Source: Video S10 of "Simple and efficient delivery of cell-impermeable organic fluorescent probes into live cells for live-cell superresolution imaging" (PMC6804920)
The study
The authors test peptide vehicles, including one called PV-1, as carriers for bright organic fluorescent probes that do not cross the cell membrane on their own. The aim is to label organelles in live cells and film them by superresolution structured illumination microscopy (SIM).

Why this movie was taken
It is one of several dual-color live SIM movies of lysosomes and the endoplasmic reticulum (ER). Live U-2 OS cells expressing SNAP-Sec61β, an ER protein, were incubated for 1 h with PV-1 (4 µM), SNAP-Alexa 488 (5 µM, labels the ER) and Morph-Alexa 647 (3 µM, labels lysosomes). The ER is shown in green and lysosomes in magenta (display colors inferred from the frames). Single panel, a small enlarged field; 20 frames, with a printed clock running from 00:00 to 02:32 (min:s), about 8 s apart. The printed "5 frames/s" appears to be the playback speed. Scale bar 1 µm.

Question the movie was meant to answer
How are lysosomes and the ER positioned relative to each other, and does their arrangement change over time?

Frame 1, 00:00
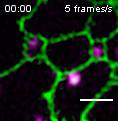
The ER here is a network of membrane tubules joined mostly at three-way junctions, as is typical of the thin periphery of a cultured cell. SNAP-Sec61β sits in the ER membrane, so the SNAP dye traces the tubules themselves, while Morph-Alexa 647 marks lysosomes, probably through a morpholine group that favours acidic compartments. In other work, motors pull both organelles along microtubules, and protein tethers hold their membranes tens of nanometres apart at contacts that pass lipid and calcium. Moving lysosomes can also drag ER tubules along and remodel the network. The movie asks whether lysosomes and ER keep their arrangement or rebuild it together over two and a half minutes.

At the start, the lysosomes lie against or inside the ER mesh. The brightest, about 0.4 µm across, abuts a tubule beside a three-way junction, and a short, faint ER spur from that junction points toward it. Another sits within a closed ER loop barely larger than itself, and a dimmer one occupies a somewhat wider loop, while the large neighbouring polygon is empty. This closeness fits tethering, but SIM cannot resolve the contact gap, and one frame cannot separate attachment from chance crowding.

The brightest lysosome also carries strong ER-channel signal in its core, which the others mostly lack. That may be SNAP dye held inside, autofluorescence or overlying ER, so it is not by itself evidence of contact.

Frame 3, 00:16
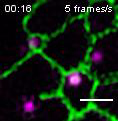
The ER is rebuilding itself around lysosomes that mostly stay put. Three lysosomes shift by less than about 0.2 µm in 16 s, while the tubules around them slide and reconnect. The dim lysosome's wide loop draws in until it nearly fits the organelle. The other loop first tightens, then opens, leaving its lysosome beside a single tubule, so enclosure can be brief. The brightest lysosome keeps its contact as the junction slides toward it and the tubule arches over it, and a tubule comes to flank it on its open side, so it now lies in a closed polygon about 1 µm wide. That persistence strengthens the case for tethering there, though crowding could also hold the two together.

Below it, a stubby bulge becomes a branch about 0.5 µm long, mainly because its base moves away while its free tip hardly shifts; the tip may be anchored, perhaps to a microtubule. A fourth lysosome travels at least 0.5 µm without a visible ER tubule trailing it, so lysosome dragging does not explain this remodelling; ER motors and junction sliding are likelier. Eight-second gaps hide the individual fusions and breaks.

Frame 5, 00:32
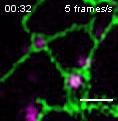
The ER keeps reshaping around its lysosomes, and the contacts differ in how they behave. The brightest lysosome moves less than 0.1 µm, yet its polygon narrows to about half its former width. The far wall is replaced as a faint inner strand appears and the original tubule swings outward and is lost from view. This favours a contact that survives turnover of the surrounding tubules. The dim lysosome shifts about 0.2 µm, mostly by 00:24, and ends near the middle of its tight loop, so that enclosure lasts.

The lysosome beside the single tubule behaves differently: it moves about 0.4 µm in all, first onto the tubule, then straddling it with most of its signal just past the other side. Lysosome and tubule may simply overlap in depth as one slides over the other, and a lasting tether could still slide along the membrane.

The free-ended branch shortens, then the network around it reconnects, placing a tubule against the previously isolated fourth lysosome. ER growth or sliding, with a lysosome shift of about 0.3 µm, probably made this new apposition, though tethering is not shown.

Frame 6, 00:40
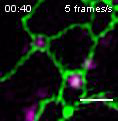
The ER keeps reorganising around the brightest lysosome, which moves less than 0.1 µm. The faint, doubled side walls of its polygon give way to single, well-defined tubules, probably by zippering or retraction, while the upper tubule stays against the lysosome. Below, the crossing tubule bends apart and ER membrane gathers into a bright body about 0.35 µm wide. This may be membrane from collapsed tubules pooling at a junction or small sheet, though a tubule seen end-on would look similar.

The lysosome straddling the single tubule, if it is the same one, drifts back only about 0.15 µm and still overlaps it, its centre now slightly on the original side. The tubule looks continuous before and after, and so small a shift fits the two sliding over each other in depth rather than breakage, although a quick break and reseal could be missed.

The dim lysosome stays ringed by ER. The fourth lysosome keeps its new apposition as the adjacent branch loses its free tip and joins the polygon's wall, so this contact also outlasts local rewiring, at least briefly.

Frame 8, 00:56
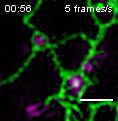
The ER network rewires again, and the lysosomes' associations with it diverge further. The brightest lysosome moves less than 0.1 µm while its arch peaks and then flattens and the right wall kinks outward, so its close apposition survives another change of shape. The dim lysosome also stays ringed, although one attached tubule slides around the ring to a new junction; the enclosure outlasts the connections feeding it.

The dense ER body first draws out into a triangular junction, then gives way to several thin tubules, favouring a small membrane reservoir over an end-on tubule. Nearby, two tubules converge into a thicker stem, probably by zippering.

The lysosome overlapping the single tubule loses its overlap when the tubule swings away, then regains it as the two come back together, so ER movement accounts for much of their changing relation. The fourth lysosome ends its apposition in two steps: by 00:48 it has itself moved off while the tubule is still there, then the adjacent ER branch shortens and rewires, leaving about 0.4 µm between the lysosome's centre and the branch tip. That contact was temporary and gave way without visibly dragging the ER along. Its streaked outline probably reflects motion during SIM acquisition.

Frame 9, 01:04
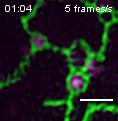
The ER closes a tight ring around the brightest lysosome, which shifts less than 0.1 µm. Its roughly 1 µm polygon contracts to an outer width of about 0.7 µm, and the thin tubules below merge or retract into a single stem. The lysosome now resembles its dim neighbour, so enclosure can form around a nearly stationary organelle. Sliding junctions and tubule shortening under membrane tension probably shrink the loop until the lysosome blocks further closure; tethers may help, but this does not require them.

The dim lysosome remains surrounded, although its ring is fainter on one side. Between the two lysosomes, the large polygon gives way to a smaller one whose top appears open, suggesting a break or an out-of-focus segment. The lysosome beside the tubule keeps its overlap. The lower free-ended branch lengthens to about 0.7 µm as its base shifts and its tip stays put, again favouring an anchored tip. The fourth lysosome is no longer visible; it may have moved away or left focus.

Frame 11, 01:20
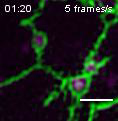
The ER now encloses a third lysosome, and the wider network is straightening and shortening around all three. The lysosome beside the tubule moves only about 0.1 µm. ER first flanks it on two sides, then surrounds it in a small ring with a free-ended branch, so here too membrane rearranges around a nearly stationary organelle. The ring is close to SIM resolution, so its closure is uncertain. This lysosome's signal is briefly elongated midway, perhaps from motion or a passing neighbour.

The brightest and dim lysosomes stay ringed, each shifting less than 0.1 µm, while their connections change. The polygon between them disappears within 8 s. Two tubules leaving the dim lysosome's ring converge at a junction, which then slides away, leaving a stem about 0.5 µm long. This fits tension-driven zippering.

The lower branch's base relocates toward the brightest lysosome's ring, yet its tip hardly moves, strengthening the case for an anchored tip. The lysosomes may likewise act as pinning points, although passive obstruction remains possible.

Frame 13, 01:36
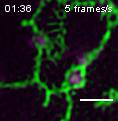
The brightest lysosome and its ER ring now move as a unit, the clearest sign so far that the two are mechanically coupled. Both hold position for about 8 s, then shift together by roughly 0.2 µm while the ring's outlet below slides to its corner. A small gap stays between lysosome and upper ring, so loose caging would explain this as well as tethering, and which one pulls is unclear.

The third lysosome's enclosure was brief: it moves about 0.3 µm, mostly in the first 8 s, as ring and side branch are lost, and ends beside a thick tubule. The dim lysosome stays put, but its ring fades and the stem below doubles to about 1 µm as its junction slides away. The lower branch reattaches to another tubule around an almost fixed tip, again suggesting anchorage.

A thin tubule over 1.5 µm long enters the empty polygon, probably pulled along a microtubule. Its later ladder-like mesh is probably motion during SIM acquisition.

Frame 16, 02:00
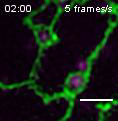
The dim lysosome regains a distinct ER cage, which this time forms as membrane is gathered in. The ladder-like mesh beside it resolves within 8 s into small loops with a free-ended tubule, so real tubules lay beneath the motion blur. That tubule then shortens and curls back, and by 02:00 the lysosome sits in a ring about 0.6 µm wide with a dense ER nub alongside, probably pooled membrane from the collapse. The lysosome shifts only about 0.15 µm, so enclosure here is renewable rather than permanent.

The brightest lysosome drifts about 0.1 µm and its ring rounds up around it, extending their association without separating tethering from caging. The third stays beside its tubule, then moves about 0.15 µm into the corner between tubule and ring.

The lower branch is absorbed as its parent tubule moves onto the nearly fixed tip, leaving a corner there with a short, varying stub. This strongly suggests an anchor pinning the ER.

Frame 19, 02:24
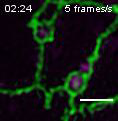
The ER keeps rewiring outside its cages while the lysosomes inside hardly move within them. The brightest lysosome moves less than 0.1 µm and its ring persists, even though the side tubule and lower outlet, which shared a corner, come to join it separately. The ER-channel signal over this lysosome's centre, present from the start, remains while its Morph signal has faded; membrane above or below, SNAP dye held inside or autofluorescence could give it.

The dim lysosome and its ring shift together by about 0.12 µm by 02:08, a second sign that a lysosome and its cage are mechanically linked, though again loose caging would do. The ring then rounds up and the nub beside it shrinks, as if stored membrane were being drawn back. The third lysosome settles about 0.1 µm deeper into the notch between ring and tubule, and the tubule kinks beside it, which fits attachment or simple wedging.

The lower branch re-emerges, about 0.45 µm long, mainly because its parent tubule recedes; its tip stays within about 0.1 µm, as expected of an anchored point. Beneath the brightest lysosome, dense ER gives way to a smooth tubule joining the outlet, again suggesting a membrane reservoir.

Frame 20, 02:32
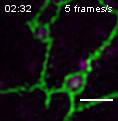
The ER straightens and reconnects between its cages while all three lysosomes move about 0.1 µm or less. The brightest stays ringed as its cage becomes more angular, suggesting tubules pulling on its corners. The ER-channel signal over its centre persists, as in every earlier frame, although its Morph signal has dropped to about a third or less; a passing tubule is therefore unlikely, and dye retained inside or autofluorescence is likelier.

The dim lysosome's ring tightens on one side and fades on another as the stem's attachment slides about 0.25 µm to the former nub, so that nub may be partly a junction rather than only stored membrane. The third lysosome backs about 0.1 µm out of its notch, so its earlier settling was not lasting. Its tubule straightens farther away but stays kinked beside it, fitting local pinning. The lower branch's tip again holds still.

Over the movie, cages repeatedly form and remodel around slow lysosomes. Some associations last and others do not; SIM cannot separate tethering from caging.

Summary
The peripheral ER, traced by SNAP-Sec61β, is a mesh of tubules and three-way junctions that rewires within seconds around much slower lysosomes. Tubules probably slide, zipper, retract and refuse under membrane tension and motor pull, as in models where tension-driven shrinking balances new tubule growth (PMC11494354), though 8 s gaps hide individual fusions and breaks.

At 00:00 one lysosome abuts a tubule and two sit in loops. By 00:40 the dim lysosome's loop has tightened, the other loop has opened, leaving its lysosome overlapping a tubule, and the brightest lies under an arch. That arch closes into a ring by 01:04 and persists, changing shape, to 02:32; around 01:36 ring and lysosome shift together by about 0.2 µm. The dim lysosome's ring fades around 01:36, re-forms by 02:00, shifts with it by about 0.12 µm by 02:08 and is uneven at 02:32. The third is briefly ringed around 01:20, then stays beside a tubule. A fourth, mobile lysosome meets ER near 00:32, moves off by 00:48 and is no longer visible by 01:04. The polygon between the dim and brightest lysosomes collapses by 01:12, leaving long stems.

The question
The movie answers this partly. On position, it is fairly clear: the three main lysosomes stay beside or inside ER loops, within SIM resolution, at nearly every time point (00:00, 00:40, 01:04, 02:00, 02:32). On change, it is clear: the ER does most of the rearranging, tightening a loop by 00:40, closing a ring by 01:04 and rebuilding another by 02:00, while the caged lysosomes shift by about 0.2 µm or less per step and end about 0.1 µm (brightest) and 0.4 µm (dim) from where they began. Associations range from persistent to brief. ER tethers can restrict lysosome movement in U-2 OS cells (PMC8316374), but this movie does not show whether tethers, crowding or simple obstruction maintain the arrangement, or whether rings enclose lysosomes in depth. Few lysosomes in one small field also limit generality: in a companion movie (S11) a mobile lysosome instead stays at or near the tip of a lengthening ER tubule.

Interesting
1. ER loops shrink around lysosomes but stop at them (00:40, 01:04), while the empty polygon between them collapses. Lysosomes may block loop closure, or tethers may stabilise the rings. The pattern is only moderately sure, since a small empty loop at the field's edge also lasts from 01:04 to at least 01:36 before closing by 02:16; its cause is open. Compare loop lifetimes around lysosomes and inert beads and in empty loops, with and without depletion of contact proteins such as VAPA/B, and check by correlative electron microscopy.

2. A branch tip below the brightest lysosome stays within about 0.15 µm from 00:56 to 02:32 while its base moves (01:20) and its parent tubule merges with it (02:00) and recedes again. This suggests an anchor, perhaps a microtubule or adhesion; fairly sure. Image both, and depolymerise microtubules.

3. The brightest lysosome carries ER-channel signal in its core from 00:00 to 02:32, while its lysosomal signal dims, probably through bleaching. Simple bleed-through is unlikely, because equally bright lysosomes in companion movies, and the bright fourth lysosome here, show little of it. PV-1 delivers dye through an endocytic route with endosomal escape (PMC6944678), so SNAP dye that never escaped is a plausible source; autofluorescence, overlying ER or ER-phagy are alternatives; low confidence. Test dye in cells lacking SNAP-tag, unstained cells, z-stacks and an ER-phagy reporter.

